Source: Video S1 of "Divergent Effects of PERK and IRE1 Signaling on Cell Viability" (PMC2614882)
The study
The authors ask how two signaling branches of the unfolded protein response, controlled by the endoplasmic reticulum (ER) proteins PERK and IRE1, affect proliferation and survival of human embryonic kidney (HEK293) cells. They use drug-sensitized versions of PERK or IRE1 to switch on each branch without protein misfolding, and compare this with chemicals that cause misfolding in the ER.

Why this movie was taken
It is the comparison with a general ER stressor. HEK293 cells (the text indicates wild-type, without a drug-sensitized transgene) received mock solvent (left frame) or tunicamycin, which causes protein misfolding in the ER (right frame); the methods give 5 µg/ml tunicamycin and dimethylformamide as solvent. Live phase-contrast imaging, 10× 0.3 NA objective, 37 °C, 5% CO2; there is no fluorescent marker. The methods state one image every 5 min for 48 h after drug addition; the printed clock runs from 0 to 2790 min. No scale bar is visible in the first and last frames.

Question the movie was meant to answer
How do cell number, cell shape and attachment compare over about two days between solvent-treated and tunicamycin-treated cells?

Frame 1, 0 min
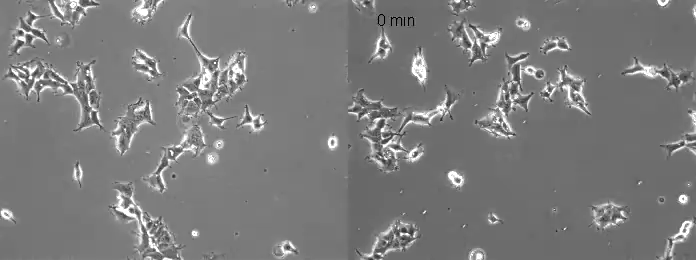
HEK293 cells are adherent, epithelial-like cells that grip the dish through integrins, hold one another through cadherins, and typically divide about once a day. These surface proteins are folded and N-glycosylated in the ER, so growth and adhesion both depend on that compartment. Tunicamycin blocks the first step in building the N-glycan precursor, so new glycoproteins misfold. PERK should then phosphorylate eIF2α and slow translation, while IRE1 splices XBP1 mRNA to expand folding capacity. If stress persists, these branches can help decide between arrest, recovery and death. Phase contrast reports none of this signalling directly, only its outcome in cell number, shape and attachment.

At time zero both populations look healthy and similar. Most cells are spread, thin and phase-dark, anchored by short pointed protrusions and gathered in small islands, with a few elongated cells bridging gaps, as in the close-up of the tunicamycin field. Ample bare substrate leaves room to proliferate. The solvent field starts with somewhat larger clusters, so growth is best judged against each field's own start. A few rounded, bright cells in both fields could be mitotic, poorly attached or dying; one frame cannot distinguish these. No drug effect is expected yet, because existing glycoproteins remain in place.

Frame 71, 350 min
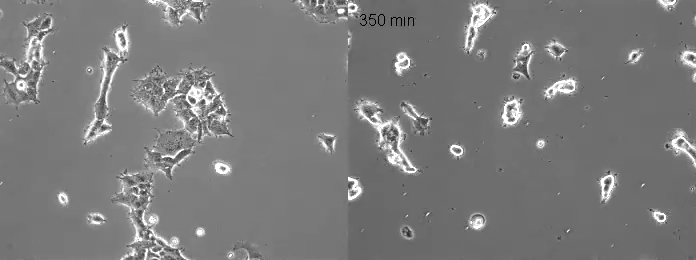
Over nearly six hours, the tunicamycin-treated cells progressively lose their hold on the dish, and the area they cover falls from about 21% of the field to 13%. At 60 min many are still flat and angular, but from about 2 h they draw in their protrusions. By 350 min most are small, thick, bright-edged clumps or near-round single cells, and the larger islands have thinned, broken up or crept out of view. Solvent-treated islands also move and rearrange, yet keep broad, flat, ruffled margins and nearly constant coverage (23% to 22%), so crawling and handling alone do not explain the difference.

Retraction this early probably reflects fewer new adhesion glycoproteins reaching the surface, perhaps worsened by PERK-dependent slowing of translation; integrins already in place usually last many hours, so altered cytoskeletal tension could also contribute. Rounding is not death. One treated cell, round and bright at 235 min, becomes two touching bodies of similar size by 245; one flattens within 20 min while the other stays a bright ball against it until about 315. This is probably a division by a cell already committed to mitosis, although a large bleb or a chance partner is possible. A few small, dark, shrunken bodies may be dying cells.

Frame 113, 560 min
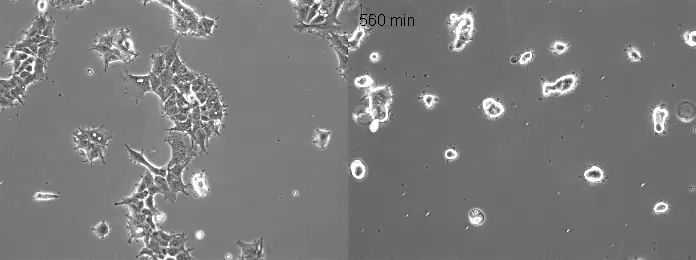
The two populations are now diverging in tissue organisation. Solvent-treated cells build a cohesive epithelial-like sheet: separate islands join into a long curved band with cells packed edge to edge. The stretched bridge of cells thins to a thread by 385 min, then parts into two compact, well-spread islands. Traction and cadherin adhesion probably drive this coalescence. The band looks fuller, but merging could account for much of that, so division remains unproven.

Tunicamycin-treated cells stay mostly small, rounded and isolated, with no visible expansion. Their cytoskeleton still works: one cell stretches into a spindle by 525 min and is round again by 560 min, and the largest clump keeps a long tail from 420 to 525 min, then pulls it in. They can extend but not hold a spread shape, consistent with weak adhesion, although altered contractility could do the same. Blurred, out-of-focus round bodies probably include detached cells; many rounded cells remain attached and motile, so death is not yet the dominant outcome.

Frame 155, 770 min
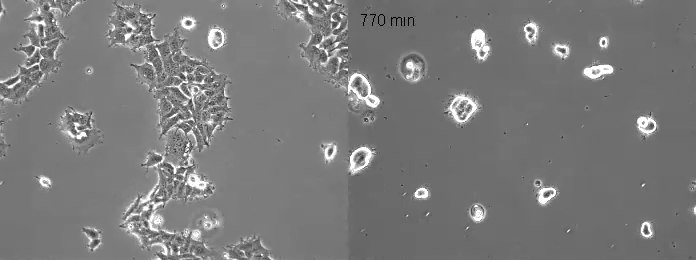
Tunicamycin-treated cells still crawl and stick to one another, but they cannot keep a spread shape. One rounded cell flattens into an angular form by 595 min, and by 665 min it appears to have joined a neighbouring clump, which then compacts. The uppermost clump throws out long arms at 595 to 630 min and is a bright, tight ball by 700 min. Actin-driven protrusion therefore works. Cohesion and contractility probably now outweigh grip on the substrate, perhaps because older cadherins persist, though this is a guess. Cell number shows no clear rise.

Solvent-treated cells visibly divide. A small isolated cell beside the lower part of the band balls up at 575 min, elongates at 610, splits into two equal bodies by 615, and both flatten side by side. The sheet also enlarges by merger: a separate island docks onto the top of the band by 665 min, and a bright, rounded group beside its lower part attaches and flattens. One small island rounds up by 735 min, and blurred floating bodies drift through, so neither rounding nor floating cells is specific to tunicamycin; durable re-spreading after rounding is the better contrast.

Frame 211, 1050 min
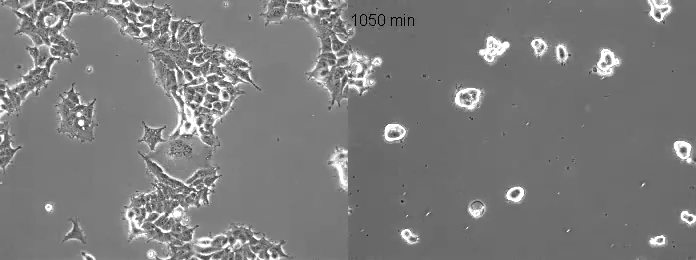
Solvent-treated cells keep turning scattered groups into a continuous epithelium. A rounded cluster beside the band docks by 865 min, flattens, and is absorbed into the sheet, and by 1050 min the band's top meets the neighbouring sheet. Its cells look more tightly packed, which suggests proliferation as well as merger. Outside the sheet, the two sisters born at 615 min stay joined as an hourglass-shaped pair until about 955 min, then part and crawl away separately. One very broad, granular cell is left bridging the narrowing neck as both halves pull away, so its grip on substrate and neighbours bears sustained traction.

Tunicamycin-treated cells still have working motility without growth. The central clump extends arms at 815 min and rounds up by 865 min; a small cell becomes a spindle, then joins a nearby pair. Objects become no more numerous, partly because cells merge. One round body with a dim rim stays put, so it is probably dead or dying. A small rounded cell near the lower edge becomes two-lobed by about 1040 min, through a lasting bleb, a stuck partner or an unequal division. By 1050 min two clumps look lobed and beaded, perhaps from blebbing, but loosely joined rounded cells could look the same.

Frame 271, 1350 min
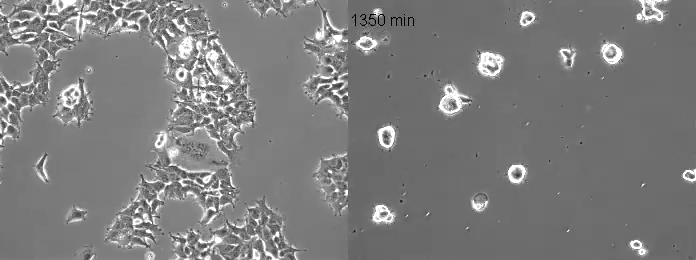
Tunicamycin-treated cells remain alive and mechanically active after nearly a day, roughly one normal HEK293 cycle, but still do not expand. The central clump looks beaded at 1150 min, becomes smooth by 1300, then pushes out a spike and small round lobe by 1350. The beading I flagged earlier is therefore reversible, fitting loosely joined cells or transient blebbing better than terminal fragmentation. The upper small cell becomes a bright doublet from about 1195 min and still looks two-part at 1335; a late division or two old partners could look alike. Near the lower edge, two small cells meet and compact into one cluster, while the large cluster beside the solvent field pulls taut and angular at about 1065 to 1080 min and then moves out of view, so fewer objects need not mean death. The dim-rimmed body stays in place.

Solvent-treated cells proliferate in view. A spiky cell beside the neck balls up by 1245 min, stays round for about 70 min, splits into two equal daughters at 1315, and both re-spread by about 1375. The packed sheet's lower part opens a hole from about 1250 min that breaks through to the margin, probably because traction locally exceeds cohesion. The broad granular cell still bridges the neck.

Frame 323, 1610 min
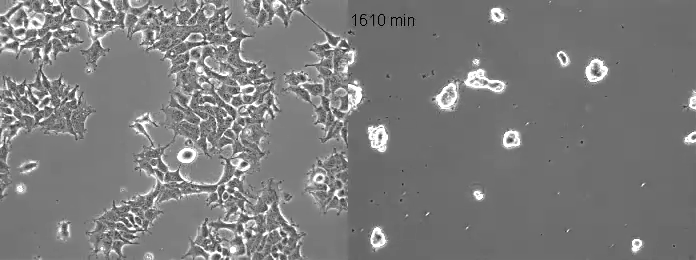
Tunicamycin-treated cells show clearer signs of damage. The dim-rimmed body collapses in place to a small bright remnant between about 1375 and 1395 min, consistent with a dead cell losing its remaining volume. The smooth cell left of the central clumps grows one lobe by 1480 min, several by 1525, fewer at 1565, then a whole crown by 1610. No neighbour visibly joins it, so this beading is better read as blebbing: contractility probably pushes membrane off a weakened cortex. Caspase-driven apoptosis could do this, but the fluctuation also allows survivable blebbing. Other cells still elongate and re-round, without durable spreading or expansion.

Solvent-treated cells divide again: an isolated lower-left cell is round from 1430 min, elongates at 1460, splits in two by 1465, and the pair flattens within about half an hour. The broad granular cell at the neck behaves differently. It holds until about 1470 min, retracts by 1480, and a large, bright round cell occupies its place from about 1515 through 1610, nearly certainly the same cell. It may be in prolonged mitosis, perhaps polyploid, or detaching; it shows no division yet. The neck then stretches around a new gap.

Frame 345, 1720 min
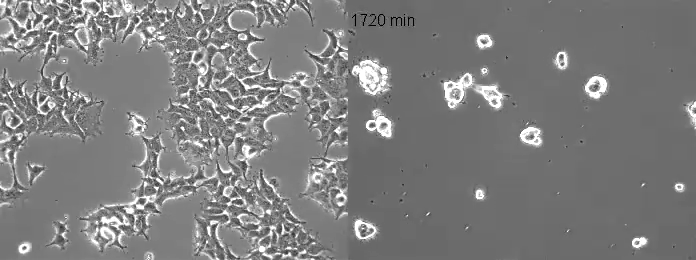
Tunicamycin-treated cells keep remodelling without spreading or expanding. In the central clump, one part stretches out to a thin bridge by 1700 min; by 1720 a small rounded cell rests against the neighbouring clump and the other part trails a tapering tail. This looks like a cell changing partners rather than dividing, so traction and cell-cell adhesion persist. The crowned cell's many lobes give way to a few larger ones, and one round body sits beside it from about 1665 min. A persistent bleb or apoptotic body would fit, but the movie cannot show whether it is still joined. The large cluster beside the solvent field moves back into view, confirming that its absence was not death, and is studded with small round lobes by 1720.

Solvent-treated cells extend their sheet to islands on both sides. The large round cell becomes lobed at 1665 min, then a crescent, and by 1720 a broad granular area lies there. Re-spreading, probably with or without mitotic exit, now seems likelier than detachment; daughters cannot be resolved.

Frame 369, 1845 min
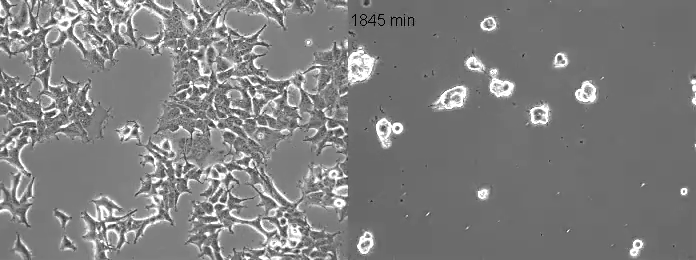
Tunicamycin-treated cells can still generate force and shape change, but the changes do not last. An isolated cell near the far edge stretches into a needle by 1745 min and is small and round again by 1785; the upper-right cell also alternates between spindle and rounded forms. In the central group, the small cell bridges both clumps until about 1765 min and then separates from the left clump, which bristles with fine spikes and moves off trailing a tail. Weak, short-lived substrate adhesion probably lets contractility reverse each extension.

The formerly crowned cell carries its round body and granular lobe around its side together, suggesting that the body is attached or stuck to it rather than free debris. The large cluster's lobes become less prominent by 1845 min, favouring reversible blebbing or loosely attached cells over terminal fragmentation.

In the solvent field, a round lower-left cell splits into two equal bodies at about 1725 min and both flatten side by side by 1745, so this rounding was mitosis. A broad, granular cell lies flat at the neck, supporting recovery there, and the sheet knits more firmly to its right-hand neighbour.

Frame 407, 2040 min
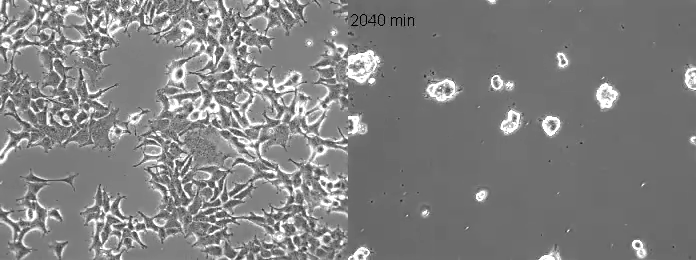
Tunicamycin-treated cells still pull and crawl at about 34 h, but none of the extensions seen here lasts. The left central clump retracts its tail by about 1925 min, sends out a longer one at 1975 and is compact again by 2010, as expected if contractility exceeds grip on the substrate. The small cell between the clumps cycles from spindle to round to angular, then settles beside a granular remnant. The formerly crowned cell rounds at 1875 min and moves toward the solvent field still carrying its granular lobe, which is probably attached or stuck to it; its round body is no longer distinct by about 1925 min. Other cells cross the field edges, so local counts stay unreliable, but no expansion appears.

Solvent-treated cells continue to fill space, now covering about 73% of their field. The isolated pair in the left gap, traceable to the division at 1315 min, stays together for about 11 h, separates by 1995 min, and one sister docks onto the left island by 2040. Bright rounded cells below the neck at 1875 and in the lower-left island at 1975 are no longer evident there by the next views, fitting brief mitotic rounding, although these daughters cannot be traced. The broad granular cell stays spread.

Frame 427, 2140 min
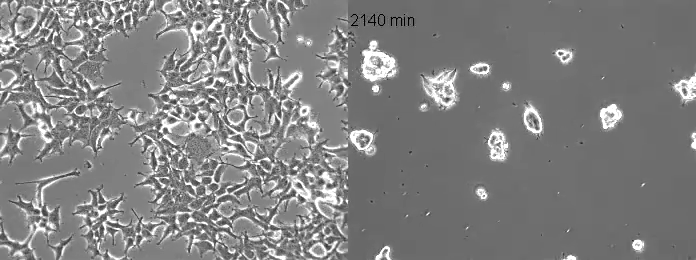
Tunicamycin-treated cells still polarise and exert traction at about 36 h. One central cell rounds at 2090 min, then becomes a spindle with fine spikes at both ends by 2125 and largely keeps it to 2140. The paired clump nearby spreads into a spiked triangle, then compacts within 15 min. The upper-left clump instead holds and enlarges its horn-like arms from 2075 to 2140 min, so some extensions persist for about an hour, but none gives flat spreading.

The small cell beside the granular remnant moves off and leaves it in place, so they were not firmly joined and the remnant is probably dead. A small round body travels steadily to the horned clump; passive drift is likelier than crawling. The upper cell is clearly two-lobed again at 2105 min, as it was at 1195 min, so it is more likely a long-standing pair than a cell dividing now.

Solvent-treated cells keep a dense sheet. A broad cell at its upper gap, rounded since about 2005 min, flattens again by 2070, consistent with mitosis or re-spreading; its products are lost among neighbours.

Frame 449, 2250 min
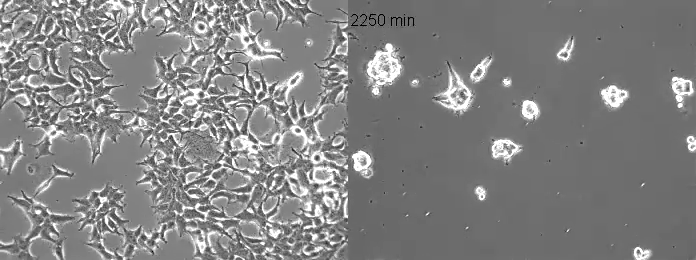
Tunicamycin-treated cells still hold some polarised arms for over an hour, but do not convert them into flat spreading. The horned clump reorganises into a spiked triangle by 2175 min, then keeps one long arm to 2250 while its body rounds and a second arm reappears. Selective retention suggests a few local adhesions can resist contractility. The central spindle rounds by 2160 min and stays compact, whereas the small cell beside the horned clump rounds at 2195 and is a spindle again at 2250. The small round body moves past the clump and then lingers away from it, so it never attached firmly.

Near the lower edge, the two-lobed object that looked like one body at 2140 min shows both lobes again by 2170. It has alternated between these appearances since about 1040 min, so this is a long-lived pair changing orientation or a persistent bleb, not a new division.

Several solvent-treated cells are rounded beside the upper gap at 2195 min, and by 2250 the group reaches into it with pointed arms, so healthy cells also move between round and spread states. Another cell in the sheet just above has stayed a bright ball since at least 2125 min, far longer than the divisions seen earlier; delayed mitosis is possible. The broad granular cell stays flat.

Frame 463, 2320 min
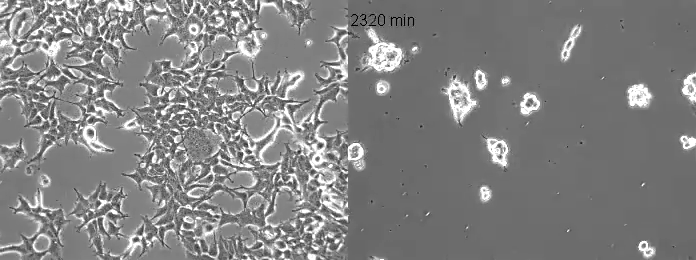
Solvent-treated cells round and retract too, so adhesion in the healthy sheet is locally dynamic. The group that armed the upper gap at 2250 min draws in from about 2265 and is a compact, bright knot by 2320, tethered to cells below by a fine fibre. The bright ball in the sheet above persists to 2320 min, over three hours in all, as delayed mitosis or weak attachment could explain. Of two cells chained across the left gap, the outer one lets go at about 2255 min, rounds, and lies free of the lower-left island by 2320. The contact between the left and central sheets also appears to part by 2320 min, probably as traction beats cohesion. Neighbouring cells nevertheless stay flat and packed, and the broad granular cell holds.

Tunicamycin-treated cells keep reshaping without flat spreading. The horned clump loses its long arm within 10 min, then holds a pointed diamond. The upper two-part cell narrows almost to separation at 2295 min, then lies as a linear, lobed chain, again suggesting linked cells rather than one spindle. The far-right clump draws in its side lobe and stays studded with shifting lobes, as in persistent, non-terminal blebbing or loosely packed cells.

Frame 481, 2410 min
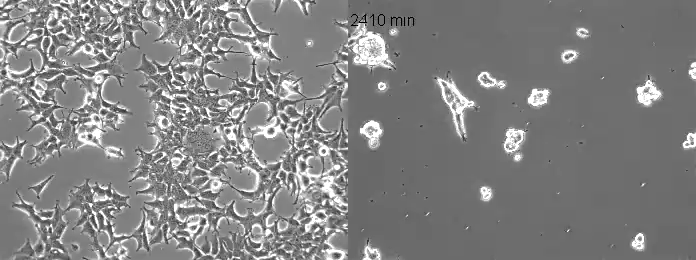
Tunicamycin-treated cells show their strongest sustained spreading of recent hours. The diamond-shaped clump lengthens steadily from about 2335 min, holds three tapering, spike-tipped arms by 2395, and by 2410 is a long, thinner form with a greyer interior. Some adhesions therefore still withstand actomyosin tension, perhaps because stress is partly relieved, though grip is concentrated at a few tips rather than broad flat margins. The upper lobed chain parts at about 2365 min into two small bodies that stay apart and reshape separately. They had looked two-part since about 1195 min, so delayed abscission or separation of older partners would fit, not a fresh division. The lower central clump buds off a small round body by 2405 min.

In the solvent field, the cell released in the left gap, rounded since about 2320 min, elongates by 2380 and is a flat spindle by 2395, so re-spreading needs no neighbours. A different cell, at the margin of the left sheet, is a ball from 2290 to 2375 min, then gives way to several bright lobes by 2380; mitosis is likely but its daughters are not resolved. The cell that had been round for over three hours becomes lobed at about 2330 and flattens by 2360 with no clear daughters. The broad granular cell stays flat.

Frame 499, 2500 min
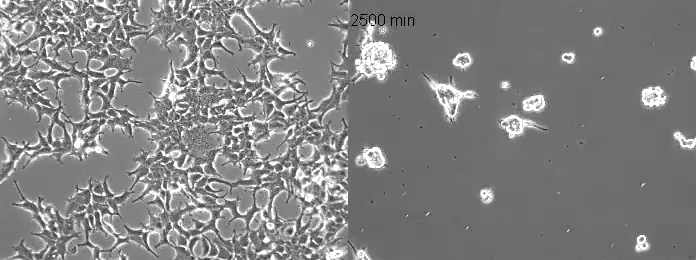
Tunicamycin-treated cells can hold a few adhesive arms while others fail. The spread triangular clump keeps three arms until about 2455 min, then draws in the lower one within 15 min and thickens, while the upper-left and right arms persist to 2500. Contractility probably breaks the weakest tip first. The lower central clump takes its small round bud back by 2435 min, so such bodies are not always debris. The formerly crowned cell turns bipolar and spiked by 2485 min, then rounds again, its granular lobe still attached. The small cell near the upper arm touches and again leaves the old granular remnant, which shows no shape change and is probably dead. The large cluster swaps one arm for another and appears to touch a nearby small round body by 2500. None of this adds to the population.

Solvent-treated cells reseal their sheet: the left and central sheets touch again by about 2470 min, so the parting was temporary. The isolated lower-left spindle shortens at 2425, is round by 2435, then docks onto its neighbouring island and flattens. A bright cell below centre becomes an irregular bright mass by 2470 and is lost among flat cells by 2485, possibly mitosis.

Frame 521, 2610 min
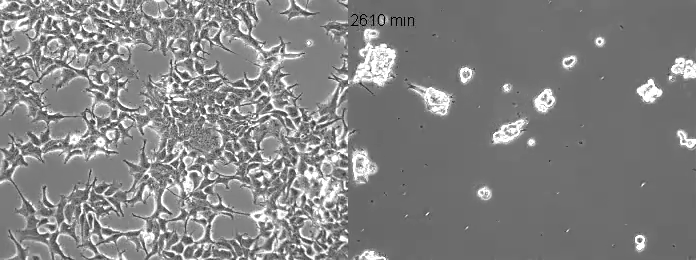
Tunicamycin-treated cells continue to trade one adhesive arm for another, even after more than 43 h. The triangular clump regrows the lower arm it had lost, stretches it into a long, spiked tail that lasts from about 2555 to 2590 min, then pulls it in by 2610 after the right arm has gone. Only the upper-left arms still hold, and the body thickens. Protrusion therefore persists, but probably too few adhesions mature to balance contractility. Its small neighbour runs the same cycle faster, becoming a spindle by 2520 min and rounding by 2555.

The formerly crowned cell's granular lobe travels halfway around it without separating, again supporting attachment. The central clump retracts its tail, and a lobe on its lower edge rounds up from about 2540 min, is a separate ball by 2555 and moves clear by 2575. The earlier bud rejoined, whereas this one does not; a shed bleb, apoptotic body or small cell would fit. A lobed cluster enters from the far edge, so it is not growth.

Solvent-treated cells maintain their sheet while its gaps change shape. Bright rounded cells by the lower gap at 2575 to 2590 min could be mitotic or retracting; the broad granular cell stays flat.

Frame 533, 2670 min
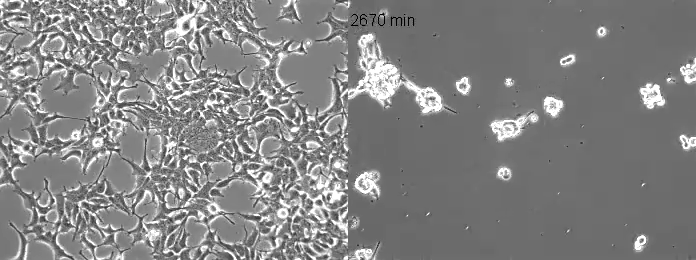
Tunicamycin-treated cells now use their few remaining arms to connect with neighbours. The large cluster advances and puts out new arms, while the formerly triangular clump keeps its upper-left arm; the two meet at about 2650 min and are joined by a taut strand at 2670. On the opposite side, that clump extends a thin, straight spike that lengthens from 2640 min as its body rounds. Cell-cell contact probably gives the arm a firmer anchor than the substrate does, although contact alone does not show cadherin junctions.

The central clump sends out a long lower tail by 2650 min and loses it by 2670, while its other end meets the small round body nearby. The remnant that collapsed by 1395 min, since roughly doubled in area and lobed, leaves its place after about 2635 min and moves toward this clump. Loosened drift of a swollen dead body could explain this, but it makes my earlier reading of death less secure. The formerly crowned cell again stretches, then rounds by 2660, keeping its granular lobe. Aggregation, not proliferation, is changing these groups.

Solvent-treated cells keep their dense sheet, and one spreads into the upper-left gap by 2660 min. Near the top of the sheet, what appears to be a large flat cell contracts in place from 2660 min and is thick and bright by 2670.

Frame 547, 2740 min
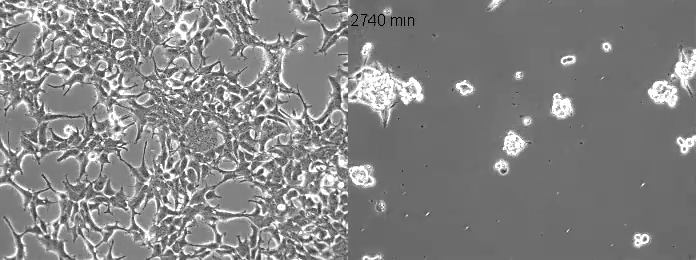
Tunicamycin-treated cells now aggregate by pulling on one another. The strand between the formerly triangular clump and the large cluster holds, while the clump's outer spike is gone by 2695 min. The strand then shortens stepwise, and by 2730 to 2740 the clump lies against the cluster. Contractility probably reels it in because cell-cell contact outlasts substrate grip. The molecules are unknown: in keratinocytes, tunicamycin weakens cell-cell adhesion too [PMC6259015], so residual cadherins or simple sticking are both possible. The large cluster meanwhile grows a pointed arm from its lower edge after 2715 min.

The central clump becomes compact and spiky by 2695 min and moves down beside the lobed former remnant, which has itself travelled to meet it by about 2690 and then stays nearly still. The small round body the clump had touched is left clear by 2740, so they were not firmly joined. The lower-edge pair looks three-lobed again at 2740, as it did at 2410, so this is not a new cell.

Solvent-treated cells keep their dense sheet. The cell that contracted near its top stays as a bright ball in one spot through 2740 min, with bright neighbours and a bare gap opening beside it; mitotic rounding or local loss of grip would both fit.

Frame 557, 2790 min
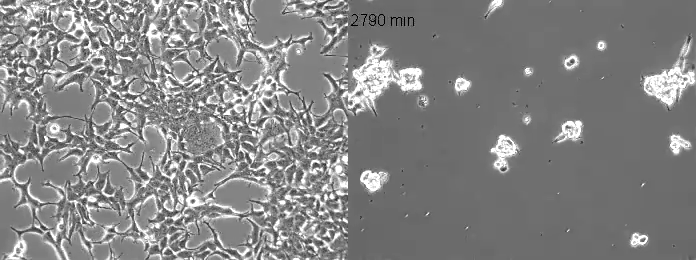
Tunicamycin-treated cells are still aggregating at about 46 h, and still exert traction without rebuilding flat margins. The far-right clump meets its spiky neighbour by about 2765 min and joins it in one mass that extends a long, tapered arm by 2790. The large cluster and the formerly triangular clump stay linked, but strands and a gap reopen between them from 2765 min, so the pull is not a one-way compaction. The upper central clump grows a tail by 2790, while the lower one presses against its small lobed neighbour.

A dark, granular body glides past the formerly crowned cell, which keeps its own lobe, then slows near the clump. Its unchanging round form suggests a dead cell drifting passively.

Solvent-treated cells keep a dense, spread sheet with its broad granular cell flat. Over the movie their coverage rises from about 23% to 83% of the field, by proliferation, since several isolated cells visibly divided, as well as by merger and spreading. Treated cells fall from about 21% to a low near 7% and end at 11%, and the late gain comes largely from clusters entering at the edges. Many remain motile, so growth and stable substrate attachment failed before universal death.

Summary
HEK293 cells need ER-folded, glycosylated surface proteins to grip the dish and each other. At 0 min, both populations are spread in small islands with bare substrate between them. Solvent-treated cells crawl, join islands (band by 560 min), divide (isolated cells at 615, 1315, 1465 and 1725 min), link neighbouring sheets (1720 to 2040 min) and fill most of the field by 2790 min; their coverage rises from about 23% to 83%. Local rounding, gaps and re-spreading continue throughout, so this epithelium is dynamic.

Tunicamycin-treated cells withdraw their protrusions from about 2 h and are mostly rounded by 350 min; coverage falls from about 21% to 13% by then and to a low near 7% at 1610 min. Many keep moving and changing shape, with reversible arms, lobes and buds, so their cytoskeleton works while broad spreading fails. One early treated cell probably divides (245 min). A few bodies that stay in place are probably dead. Late on, some clumps hold tapering arms for an hour or more (2075 to 2500 min), then aggregate with neighbours (2650 to 2790 min). Weak adhesion from defective glycoproteins probably contributes; phase contrast cannot show UPR signalling.

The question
The movie answers shape and attachment clearly, and cell number partly. Solvent-treated cells stay mostly flat and cohesive, and their sheet expands greatly (0, 1350, 2040 and 2790 min). They proliferate: at least four isolated cells round up, split into two equal daughters and re-spread, and one sister pair stays together for about 11 h before one joins a sheet. Tunicamycin-treated cells become rounded, weakly spread clumps by 350 min and never expand beyond their start (1350, 2040, 2500 and 2790 min), although many remain attached and motile. Their small late rise to 11% comes largely from clusters entering the field.

Exact counts, division rates and death rates are not available: clumps hide cells, cells cross the field edges, and viability is unmarked. Two-lobed treated cells persist for a day or more and cannot be counted as divisions. The movie therefore cannot separate arrest from division balanced by death, or assign the effect to PERK or IRE1.

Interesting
1. Tunicamycin-treated cells retract within hours, possibly before existing integrins are lost. The timing is clear; the cause is not. Altered contractility, reduced translation or short-lived adhesion proteins could contribute. Test with surface-integrin turnover, PERK or ROCK inhibition, and inhibitor washout.

2. Some treated cells reverse blebbing-like lobes, take back a bud (2405 to 2435 min) and later hold arms, suggesting survivable stress or partial adaptation. A remnant that looked dead after collapsing by 1395 min later doubles in area and moves after 2635 min. The reshaping is clear; adaptation is a guess, because loosely joined cells can mimic blebs, dead bodies can swell and drift, and selection of hardier cells is possible. Test with membrane, viability and caspase reporters, XBP1-splicing and CHOP reporters in single tracked cells, and drug washout.

3. A broad, granular solvent-treated cell bridges the sheet's neck, rounds in place from about 1480 min, stays round or lobed to about 1700, and a similar flat granular area persists there to 2790 min. The ordinary divisions seen here took roughly 30 to 70 min of rounding, but this took over three hours and gave no visible daughters. A second sheet cell is round from at least 2125 to 2325 min and also flattens without clear daughters. Both could be polyploid or multinucleate cells leaving mitosis without dividing. I am confident the first re-spread, but not of its ploidy. Test with nuclear and membrane labels, DNA content and senescence staining.

